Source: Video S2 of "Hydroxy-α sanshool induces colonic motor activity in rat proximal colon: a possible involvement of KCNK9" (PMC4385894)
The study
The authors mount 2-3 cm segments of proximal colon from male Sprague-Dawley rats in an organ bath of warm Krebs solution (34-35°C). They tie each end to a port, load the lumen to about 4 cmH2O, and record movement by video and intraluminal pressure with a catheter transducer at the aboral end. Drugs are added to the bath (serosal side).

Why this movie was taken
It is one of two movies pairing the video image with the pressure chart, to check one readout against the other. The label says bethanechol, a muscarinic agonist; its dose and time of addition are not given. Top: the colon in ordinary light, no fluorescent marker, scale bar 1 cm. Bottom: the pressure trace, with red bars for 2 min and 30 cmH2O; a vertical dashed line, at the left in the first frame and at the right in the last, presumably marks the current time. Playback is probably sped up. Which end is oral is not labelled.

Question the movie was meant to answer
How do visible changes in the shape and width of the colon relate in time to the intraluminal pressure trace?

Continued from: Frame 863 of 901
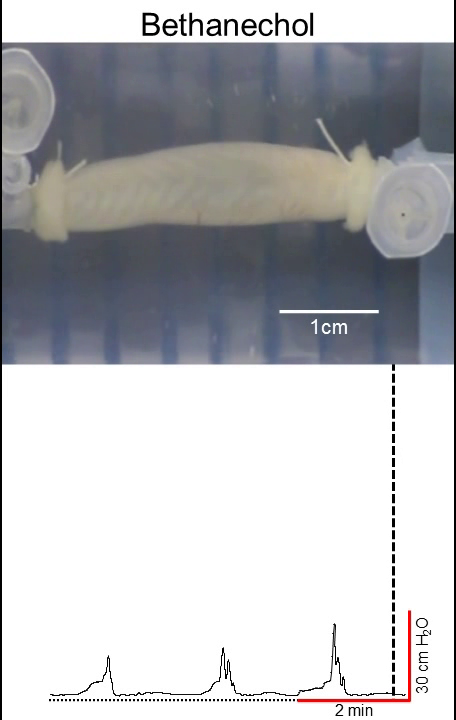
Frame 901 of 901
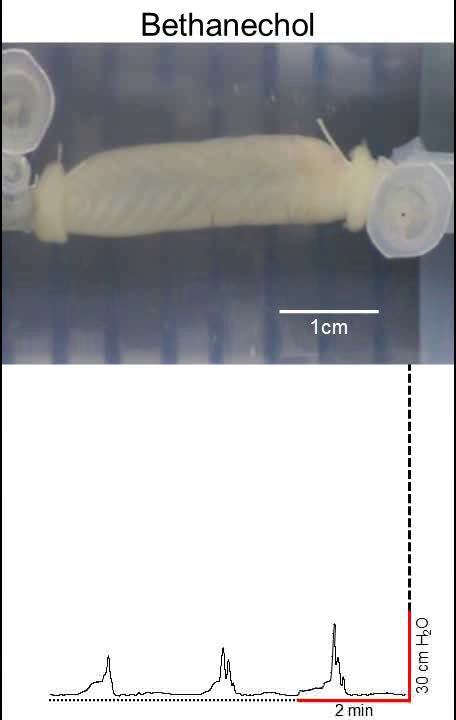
The resting colon keeps filling, and its relaxed circular muscle yields without starting a sixth wave. Mid-segment widens from just over 8 to about 9 mm, while the wall near the oral tie opens more, from roughly 6.5 to 8.5 mm. Most of this comes in the first 9 s or so, after which the outline holds. No part narrows to supply the volume, so inflow through a port has probably continued, and this gradual phase makes a simple video cut less likely. Residual oral tone may also be fading.

Pressure stays at baseline, which fits a compliant wall even with the suspected slip. The third wave's neck took about 20 s to form after distension and the fifth's longer, so the movie ends too early to test stretch as the trigger.

Overall, contractions start orally and travel aborally. Large peaks probably need terminal squeezing, weaker waves barely register, and the fifth wave's apparent reversal more likely reflects timing slip than physiology.

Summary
Circular muscle narrows the colon into travelling rings, coordinated in colon generally by pacemaker cells and enteric nerves. Bethanechol strengthens contraction through muscarinic receptors; in rat colon it evokes slow propagating waves even with nerves blocked (PMC3618275). The companion control movie, from a similar segment, shows oral rings about as often (every 65 s or so, against about 68 s here), but with a wider lumen, shallower necks and rises of only 3–6 cmH2O. Bethanechol therefore probably deepens and strengthens contractions more than it speeds them, though this compares single recordings. Times come from the chart cursor and its 2-min bar (about 6.6 min in all).

Five waves started at the patterned, probably oral end. The first crossed the segment, and its terminal squeeze matched a peak of about 13 cmH2O at 70 s. The second (about 90–140 s) faded short of the aboral tie with almost no pressure. At about 147 s the relaxed colon widened abruptly at baseline pressure. The third wave followed, peaking near 16 cmH2O at 195 s. The fourth (about 215–260 s) faded at about mid-segment, and the colon refilled abruptly at about 270 s. The fifth (about 310–365 s) emptied the terminal chamber after the 24 cmH2O peak at 315 s. The segment then relaxed and refilled by about 395 s.

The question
The movie answers this partly. In waves one and three, oral narrowing comes first, pressure ramps slowly as the ring advances, and the peak comes when the terminal chamber is squeezed (frames 115, 143, 405, 423 and the interval to 503). Pressure returns to baseline while a waist remains. Narrowing alone is not enough: waves two and four barely register (257, 315, 615). Width is not enough either: the resting colon widens at baseline pressure (335, 901). Wave five contradicts the order, since its chamber is still wide after the peak (719, 739). Its shape changes copy wave three almost exactly, so a slip of about 27 s between video and trace would explain this, but a pressure step as filling ended before it fits no slip. The cursor also starts about 7 s before the drawn trace, so exact lags are uncertain.

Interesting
First, strong waves began full and weak ones began empty. The volume inside the outline (assuming a round tube, wall included) was about 1.2, 1.7 and 1.75 ml at the start of waves one, three and five, and 0.8 ml for two and four; the peaks of 13, 16 and 24 cmH2O rank the same way. Filling may set wave strength through stretch, or simply by giving the muscle fluid to squeeze. Recovery or lingering nitrergic inhibition after a strong wave remains an alternative. Confidence is low: there are five waves, and wave five's timing is doubtful. Test with matched volume steps, NOS inhibition and tetrodotoxin.

Second, strong waves cost the segment a third to over half of its outline volume, which then creeps back over about a minute or more before jumping abruptly three times, about 2 min apart, without a ring. The first and third jumps came at baseline pressure; a small pressure step followed the second. The control movie shows no such jumps. Exchange through a port with compliant muscle is probable, but injection is possible. Measure port flow.

Third, during wave three the terminal chamber's outline changed little through two pressure peaks, suggesting tension built with little shortening, perhaps in two bursts. Confidence is moderate, limited by possible timing slip. Record synchronised video, wall force and pressure at both ends, with ports open and closed.

